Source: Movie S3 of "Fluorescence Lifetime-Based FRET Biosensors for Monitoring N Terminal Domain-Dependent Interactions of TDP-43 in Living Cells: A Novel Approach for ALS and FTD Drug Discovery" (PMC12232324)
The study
The authors build live-cell sensors of how the protein TDP-43 associates with itself, use them to screen approved drugs, and test selected compounds in cells and in C. elegans, including a strain (OW1601) that makes human TDP-43 in all neurons.

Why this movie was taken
It is one of six representative swimming recordings (two strains; untreated, DMSO or ketoconazole). This one shows the control strain OW1603, which carries an empty vector and a gut-type GFP marker (mtl-2::GFP) but no human TDP-43. Animals were grown from synchronized L1 larvae to L4, about 3 days at room temperature, on agar with 10 µM ketoconazole, then placed in M9 buffer over agar in a 12-well plate and left 1 min before filming. Single greyscale transmitted-light view of several worms; no fluorescence is shown. The methods describe 30 s recordings; frame interval and scale are not given. Body bends per 30 s were counted by tracking software.

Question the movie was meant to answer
How do control worms raised on ketoconazole move in liquid, for comparison with the other strain and treatments?

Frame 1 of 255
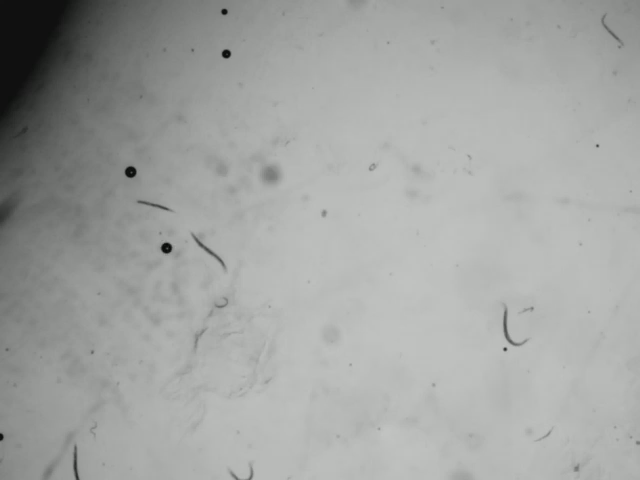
The subject is the neuromuscular system of control OW1603 worms, which carry no human TDP-43, so their swimming shows what an intact motor circuit does after about three days on ketoconazole. In C. elegans, cholinergic motor neurons excite body-wall muscle along one side, dorsal or ventral, while GABAergic neurons relax the opposite side. Stretch-sensitive feedback helps pass each bend along the body, and the cuticle and internal pressure give the muscles something to pull against. In low-resistance M9 this circuit normally produces fast, long-wavelength C-shaped bends, roughly one to two cycles per second in healthy animals, so bend count is a readout of the whole pathway. The comparison with the TDP-43 strain and other treatments will ask whether the drug itself alters that output.

The worms are caught in different postures, consistent with unsynchronised bending: two neighbours are nearly straight or gently curved, one is hooked into a J, and another at the edge of view holds a deep U. The strongly bent bodies imply muscle shortened along one side, though a single frame cannot separate active strokes from held postures. A few much smaller curled or sinuous forms are probably younger larvae, which suggests imperfect synchrony; they could also be debris.

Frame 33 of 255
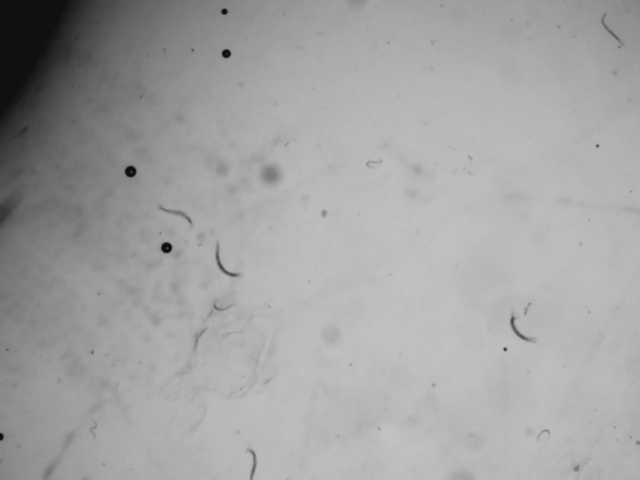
The motor circuit in most of these ketoconazole-raised control worms is cycling, with contraction switching between the dorsal and ventral muscle of the same animal. The central worm passes from a shallow S to a C, then to the opposite C, and completes almost four such cycles of about eight frames each, so frame 1 caught phases of active strokes rather than held postures. The S shapes between Cs fit a new bend forming at one end before the old one leaves the other, as in a travelling wave. Its neighbour bends out of step and both advance about half a body length, probably by swimming, though fluid drift could contribute. The isolated worm opens its J and arches the opposite way at frames 10–14, looking short and dark as it does so, which suggests that this stroke is partly out of plane.

Several small curled forms also open and re-curl, which supports living larvae rather than debris; one small sinuous form does not change. The pale worm near the upper edge keeps its hooked shape throughout and could be quiescent, stuck, dead or a shed cuticle. Ketoconazole clearly has not abolished bending, but its effect on rate needs the untreated and DMSO controls.

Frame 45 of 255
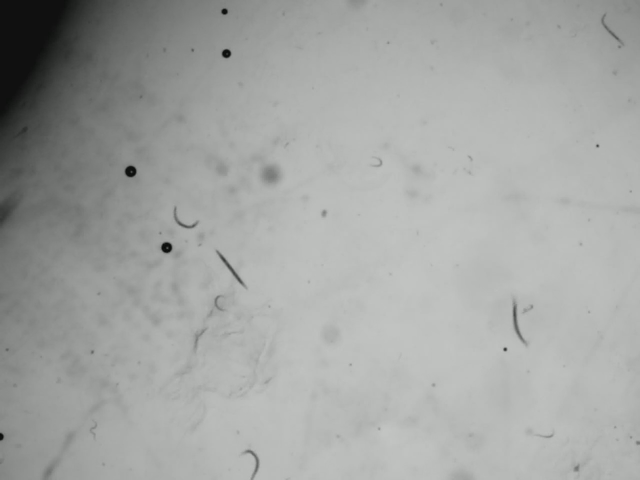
The motor circuits of the larger swimmers complete roughly one full dorsal–ventral cycle in this short interval, but not with equal regularity. The central worm goes from a C through a straight phase to the opposite C and back to the first by frame 41, about eight or nine frames. That is near one cycle per second if these 255 frames span the full 30 s, or about 1.2 if they were filmed at the roughly 10 frames per second that the companion recordings (about 298 frames) imply. It then straightens and remains almost straight at frame 45 rather than reversing as promptly, so this stroke is weaker or delayed. Its neighbour cycles at a similar or slightly faster pace, about seven frames.

The isolated worm bends repeatedly toward one side here, with little opposite curvature seen, perhaps because of uneven dorsal–ventral drive, body roll or brief opposite strokes. Its bend starts as a hook at one end, then occupies mid-body, supporting a travelling wave, probably from the head.

One small larva reverses its curl while another only unfolds and bends gently the other way. The pale worm remains still.

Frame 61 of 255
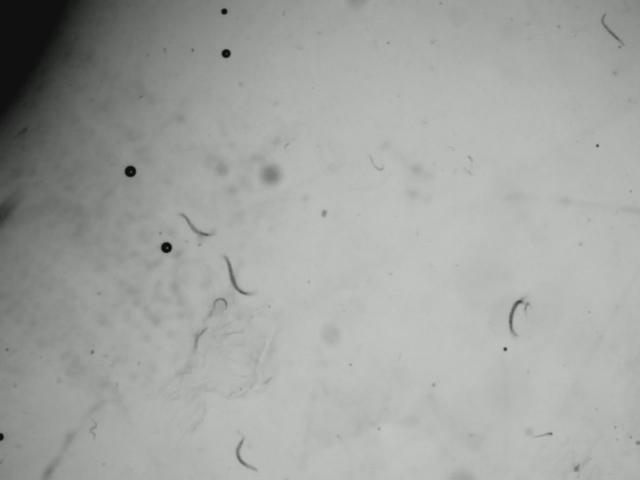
The central worm's motor circuit resumes normal alternation, so its near-straight posture at frame 45 was a brief lapse rather than the start of quiescence. The next bend begins as a hook at its leading end, the end toward which it has been slowly advancing and so probably the head, then grows into a C by frame 51. Opposite muscle dominates by frame 54, and the first C returns by frame 58, again about eight frames per cycle. The worm at the lower edge also swings fully to both sides, over roughly 11 frames, so cycle length differs between animals.

The isolated worm still contracts strongly toward one side and then only straightens, at frames 48, 56 and 61. Because the same worm arched the other way near frame 12, body roll explains this better than weak opposite muscle, though quick opposite strokes could still be missed. One larva tightens almost into a ring, unfolds into a slight opposite curve, and re-curls. The pale worm and the small sinuous form remain still.

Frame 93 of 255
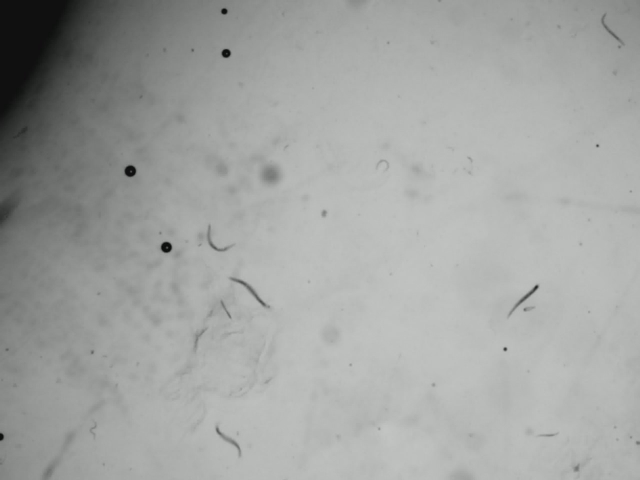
The motor circuits keep alternating dorsal and ventral contraction through this interval with no overall fading, and the bending is now clearly producing thrust. The central worm and its neighbour advance toward the lower edge while the worm there shifts the opposite way and the isolated worm moves off on its own path. The still pale worm and sinuous form stay put, so the earlier suggestion of fluid drift is now unlikely.

The central worm holds a steady eight-frame rhythm, flipping from one C at frame 83 to a deep opposite C at 87. The lower worm hooks at 72, then looks almost straight at 74–81 and shrinks to a short dark body at 80 before full strokes return. Its neighbouring swimmer also flattens briefly at 77–81. The shortening suggests that the lower worm was bending in depth, after rolling or tilting, rather than simply resting.

The isolated worm still makes its deepest bend toward the same side, but its S shapes at frames 66 and 84 show opposite curvature along part of the body.

One larva stays straight at 88–94, possibly pausing, while two others keep bending.

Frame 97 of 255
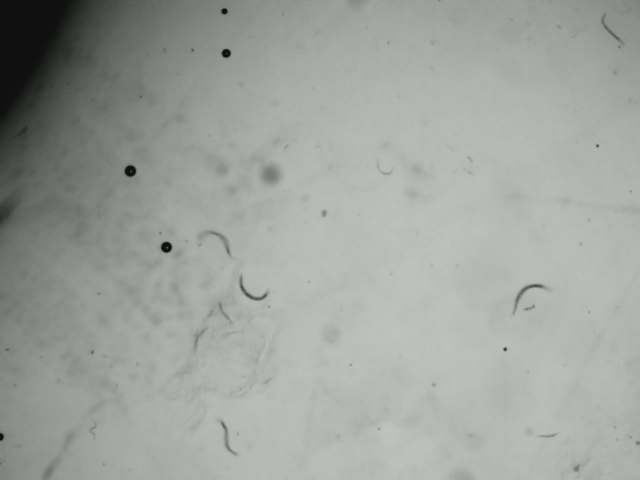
The motor circuits of the swimmers each drive about half a bending cycle here, and consecutive views show the wave's direction. The lower worm forms a hook at its upper end at frame 94, carries it through mid-body at 95 and into the lower half at 96, while the upper end already curves the other way at 97. This worm has been advancing upper end first, so the bend probably runs from head to tail, the direction that pushes a worm forward. The central worm likewise starts its bend at its leading end and builds a deep C by 97, consistent with its eight-frame cycle, and its neighbour flips to the opposite curve within about three frames.

The isolated worm stays nearly straight until 95, then bends from one end. That end looks dark and blunt at first, perhaps because it points out of plane, which would favour body roll over missing opposite strokes.

The straight larva bends again at 95–96, so it was pausing. The pale worm remains still.

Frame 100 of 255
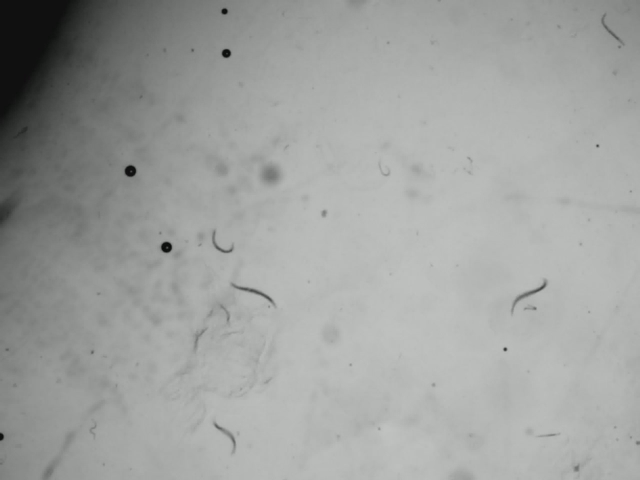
The swimmers' motor circuits are handing contraction from one side of the body to the other, and the replacement bend starts at one end while the old bend still occupies the rest. The central worm loses its deep C from its leading end backward. That end straightens at frame 98 and curves the opposite way by 100, leaving weak residual curvature behind, as expected of a head-to-tail wave. Its neighbour is faster, going from an arch through an S to a deep opposite hook in about three frames. Its same-side bends have been about seven frames apart, against the central worm's eight. The lower worm forms a hook at its upper end at 98–99 and passes it into the lower body by 100, repeating the direction seen in the last interval.

The isolated worm holds its C until 98, then one end turns the opposite way by 100, giving an S. Muscle on the supposedly weak side therefore contracts at least locally, further weakening the lopsided-drive idea.

The larva beside the central worm curls from one end, and the pale worm stays still.

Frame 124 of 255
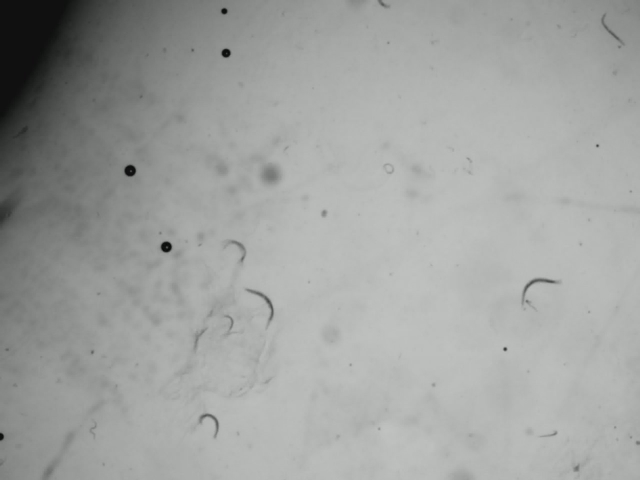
The swimmers' motor circuits are still alternating strongly, although their rhythms vary from cycle to cycle. The central worm stalls almost straight at frames 100–103, then completes the delayed stroke as a deep C at 105–107 and reverses by 110. It keeps its full projected length during the stall, so this was probably a true hesitation. It then makes full, opposite Cs at 115, 120 and 124, with no sign of lasting fatigue. The lower worm also deepens its strokes and reverses every four frames or so, faster than its earlier 11-frame cycle. The neighbour flattens at 104–110 and looks short and dark at 107–108, probably bending in depth, before resuming a cycle of seven to eight frames.

The isolated worm returns to the same-side C at 107, 115 and 123. Between them its leading end turns the other way while the body looks short with a dark end, which suggests bending partly out of plane. Body roll therefore remains a better explanation than absent opposite drive.

The larva by the central worm bends to both sides in about six frames per cycle, another repeatedly closes into a ring, and the pale worm stays still. Part of a curved body, probably another swimmer, enters at the upper edge.

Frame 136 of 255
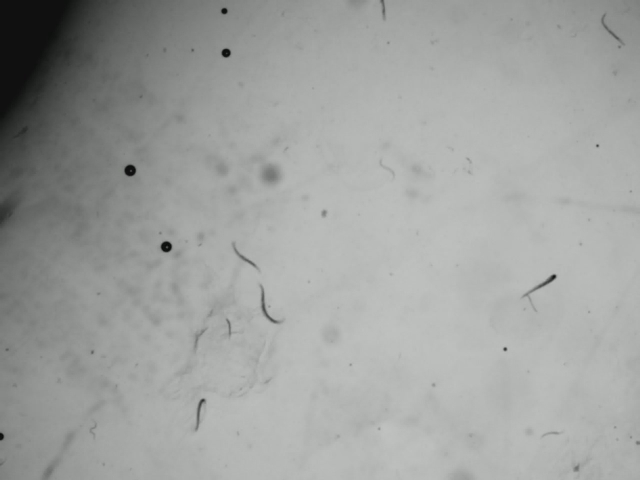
The motor circuits run at a steady beat here, each animal with its own period. The central worm repeats the same C at 124 and 132–133 and the opposite C at 128 and again from 136, so its rhythm of eight to nine frames is back after the hesitation. Its neighbour peaks on one side at 123 and 130 and on the other at 127 and 134, about seven frames per cycle, so it beats slightly faster.

The isolated worm also cycles in about eight frames. Midway between its Cs, at 128 and 136, it looks short with a dark, blunt end, so the missing opposite stroke is probably made partly out of plane. The lower worm reverses by 129, then abruptly shrinks to a short dark rod at 131–134, about a third of its usual length, and lengthens again by 136. A pressurised body rarely shortens that much, so it probably tilted toward or away from the viewer, hiding any strokes from a bend count.

The ring-shaped larva opens at 127–128, re-curls and opens again by 136. The worm at the upper edge changes its bend, confirming a live swimmer; the pale worm stays still.

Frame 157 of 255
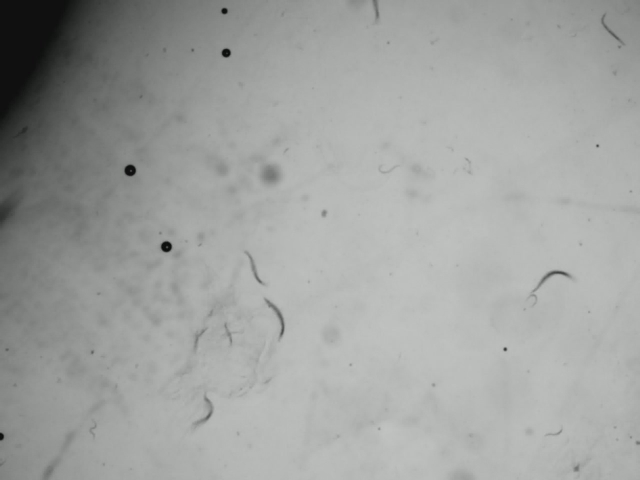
The lower worm's motor circuit was probably active all along: as its body returns to the viewing plane, full strokes reappear. It still has a short, dark hooked end at 136–142, lengthens into a straight rod at 143, looks kinked at 147, then makes a deep C at 150–153 and the opposite C by 157. Such a quick return favours tilt or roll over motor failure.

The central worm keeps alternating more slowly but more deeply. Its Cs on one side peak at 138 and 152, with one unusually deep opposite C at 145, so this cycle lasts about 14 frames and is followed by a reversal at 157. A larger bend takes longer to build and release, so the slower beat here does not mean weaker contraction. Its neighbour is nearly straight at 139–143, short at 141, then swings fully to both sides about every seven frames from 145. Both still creep forward.

The isolated worm returns to its usual C at 140, 150 and 157, with an S at 143. Larvae keep curling and opening, and the pale worm remains still.

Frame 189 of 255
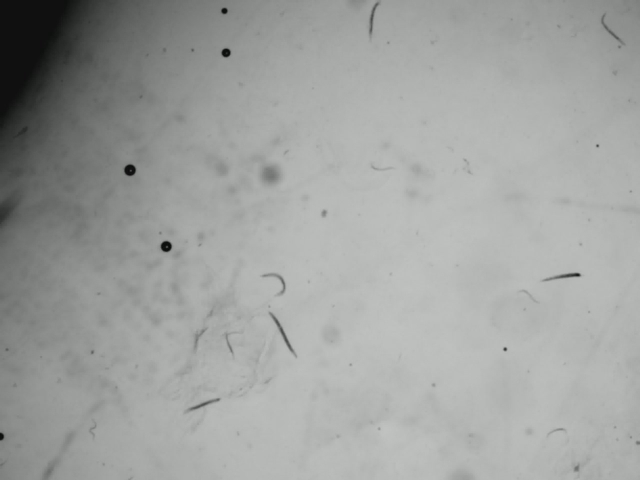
The lower worm switches from deep swimming strokes to a sharp turn. It bends to both sides on a cycle of about ten frames until it passes through a small S at 173 into a U at 174–178. That bend runs off its trailing end, and the worm is straight at 180. Its leading end then curls to the same side again, with no opposite stroke between, and folds back over the body into a hairpin at 182–187. By 189 the worm is straight with its leading end pointing nearly opposite to its direction at 180. In other work, such folding (an omega turn) comes from strong contraction along one side and reorients the animal, and this sequence fits that better than ordinary strokes with body roll.

The central worm's motor circuit still makes deep bends to both sides on a cycle of about 10–11 frames, slower than its earlier eight, then bends less and less until it straightens at 189. Its neighbour also bends fully to both sides, apart from a near-straight lapse at 169–173.

The isolated worm again makes its same-side C, with straight or S-shaped phases between. The ring-shaped larva opens after 161, bends to both sides, and closes briefly into a ring again at 179–181. The larva beside the central worm bends both ways. The pale worm remains still.

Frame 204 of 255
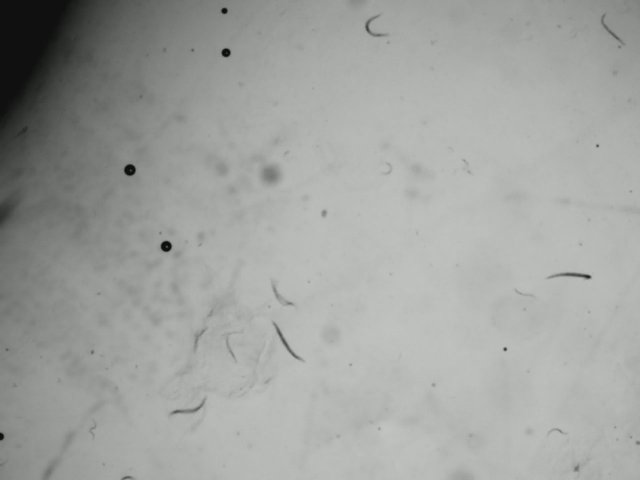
The lower worm's motor circuit settles into regular swimming on its new heading, which supports a real change of direction rather than a roll alone. A hook forms at its leading end at frame 191, the body passes through an S, and the same arch returns at 199, about seven to eight frames per cycle. The worm advances along the new axis.

The central worm instead looks almost straight, apart from its leading end, which curves one way at 191–192 and again at 200–201. At both moments its body looks about a quarter shorter and that end darker, and they are one normal cycle apart. Strokes therefore probably continue in depth after a partial roll, although bending also looks weaker between them and a real reduction cannot be excluded. This lapse is longer than the earlier ones.

Its neighbour reverses fully until 193, is nearly straight at 195–198, then alternates again; the lapse, not a slower beat, lengthens its spacing. The upper worm alternates fully over about ten frames, and the isolated worm arches to its usual side at 193 and 201. The ring-shaped larva is open at 189, re-curls into a ring at 193–197 and opens again. The pale worm stays still.

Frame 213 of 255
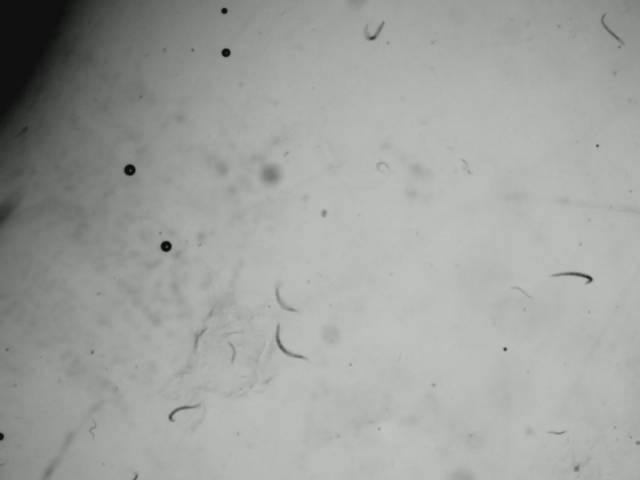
The central worm's motor circuit regains full-body alternation, so its previous lapse was temporary. It is gently curved at 205, makes a clear opposite arch at 209, passes through an S at 210, and by 213 is in a deep C on the original side. That is about eight frames per cycle, its earlier rhythm. The bend again reaches the trailing body, so muscle there was still able to contract, and the lapse probably reflected weak drive or partial roll.

Its neighbour shows the wave clearly: an arch fills the body at 207, is left only in the trailing part by 209–210, and the opposite bend has formed at the leading end by 211. The lower worm also repeats its leading-end hook after eight frames (205 and 213).

The isolated worm hooks at its dark end at 205, arches at 209 and hooks to the same side at 213, still with no full opposite stroke in view. The upper worm folds into a narrow V by 210–211, then starts to open. The larvae keep curling; the pale worm stays still.

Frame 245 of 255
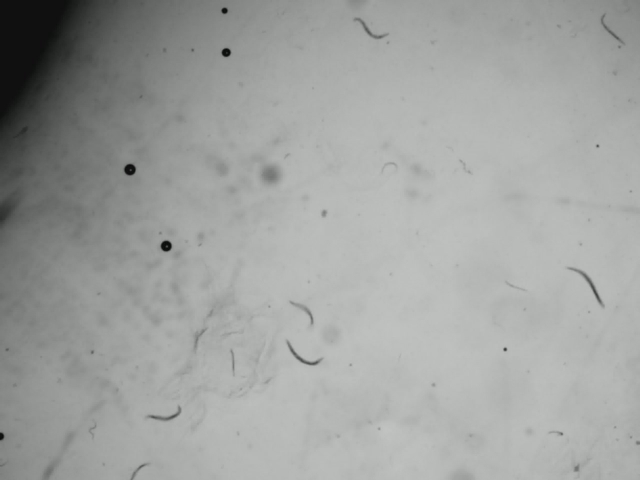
The upper worm's circuit shifts from alternating strokes to a prolonged bend, then releases into an S. The narrow V opens through frame 213 and gives way to a short, dark body at 216–219, probably tilted out of plane. The worm crumples and folds at 221–229, then holds a closed ring without a break from about 231 to 239 before opening at 241. Such a held posture fits sustained one-sided contraction, as in an omega turn or coil, rather than repeated deep strokes. In other work, swimming worms sometimes stop and curl into an O or a 6 (PMC4102393). Such bouts would lower this animal's bend count without paralysis.

The central worm shows the same C at 213, 221, 229, 237 and 245, with full opposite bends between, a steady eight-frame cycle. Its neighbour curls tightly and looks very short at 222–226, straightens by 228 and then bends again. The lower worm is nearly straight at 219–226, shortening at 221, then alternates every eight frames from 228 while still advancing. The isolated worm keeps its favoured side.

Another swimmer at the lower edge bends further into view. Larvae still curl and open; the pale worm stays still.

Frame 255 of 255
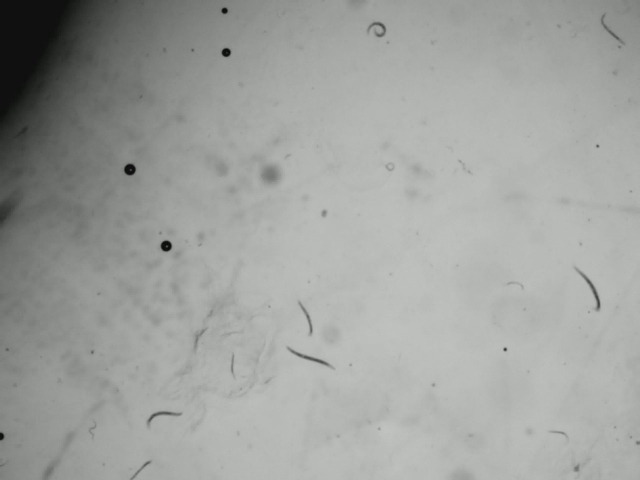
The motor circuits of the larger swimmers are still cycling as the recording ends, though not all equally deeply. The central worm goes from a C at frame 245 through an S to a shallow opposite arch at 249–250 and back toward the first C by 253, keeping its eight-frame cycle but with about half the earlier bend. The lower worm repeats its curve at 244 and 252 with full reversal between. The neighbour reverses at 246 and 249, then shows only a slight bend and looks short at 252–253, like its earlier lapses.

The upper worm's S gives way to another coil. One end hooks at 248–249, curvature spreads through the body by 252, and the worm is wound into a spiral by 255. This steady build-up favours sustained one-sided contraction over alternating strokes, though its cause is unknown.

The isolated worm bends to its usual side at 248 and 253, straightening between. One larva closes again into a ring by 249 and keeps it to the end, while another is nearly straight before bending slightly. The pale worm stays still. These ketoconazole-raised controls therefore retain active bending to the last frame, but the drug's effect on rate still requires the matched controls.

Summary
Swimming in these control worms depends on motor neurons that excite body-wall muscle on one side while relaxing the other, so that bends travel along the body and push against the fluid. No human TDP-43 is present. From the first frames most of the larger worms alternated sides. In the central, neighbouring and lower worms bends formed at the leading end and reached the rear part of the body one or two frames later, consistent with a head-to-tail wave. Several worms advanced in different directions while the pale, still worm kept its place, so swimming rather than drift moved them. The central worm usually cycled in eight to nine frames and its neighbour in about seven. The rhythm varied: the central worm hesitated around frames 43–48 and 99–104, made slower but deeper strokes at 136–175, and looked almost straight at 186–206, but recovered each time. Its neighbour and the lower worm also had near-straight lapses, often with a shortened, dark body that suggests bending in depth. The lower worm folded and reversed direction at 174–189 and swam off on a new heading. The upper worm folded from about 221, held a ring at 231–239, then coiled again by 255. Bend rate did not fade overall, although two worms ended with shallow strokes.

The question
Control worms raised on ketoconazole swim actively, with strong bends to both sides, forward progress and no lasting fatigue. Frames 1–33, 58–97, 115–136 and 208–245 show this best. Averaged with their lapses, four swimmers took about 8–9.5 frames per cycle. Measured the same way, seven worms in the DMSO control recording took about 9–12 and twelve in the untreated one about 8–15. Per frame, therefore, these animals show no slowing. The comparison is only partial: this file has 255 frames against about 298 in the others, so it is either shorter or has a longer frame interval (about 8.5 frames per second if it spans 30 s), few animals are in view, and some are smaller. The cycle is roughly 0.9–1.3 per second across these possibilities. The legend to the study's motor data reports that ketoconazole does not enhance motor function in control animals, which a single recording can neither confirm nor refute. Out-of-plane strokes, as in the isolated worm and the lower worm at 131–134, could lower tracked counts.

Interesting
The upper worm's held ring (231–239) and its second coil (248–255) could be omega-like turning or excess one-sided drive. I am fairly sure of sustained bending, unsure of its cause. Curling into an O or a 6 is described in swimming worms (PMC4102393), and coiling is more marked in worms making human TDP-43 (PMC10163325), so coils in a control set a baseline. Counting coils blind across treatments and imaging calcium in dorsal and ventral muscle would test this.

At 186–206 the central worm looked almost straight, then regained whole-body bends. It shortened by about a quarter at 192 and at 200–201, one normal cycle apart, with a dark leading end. Strokes in depth after a roll are the likeliest reading; a head rhythm uncoupled from the body is less likely. Confidence is moderate. High-speed imaging from two angles would distinguish these.

Several live animals are much smaller than the main swimmers, and two of the main swimmers are about a quarter shorter than the other two, despite the synchronised culture. Small animals are nearly absent from the DMSO control recording but also appear among DMSO-treated TDP-43 worms, so ketoconazole is not needed to produce them. Imperfect synchrony is the simplest reason; slowed development on the drug remains a guess. Staging and measuring animals from matched plates would test it, and would show whether mixed ages affect the bend counts.

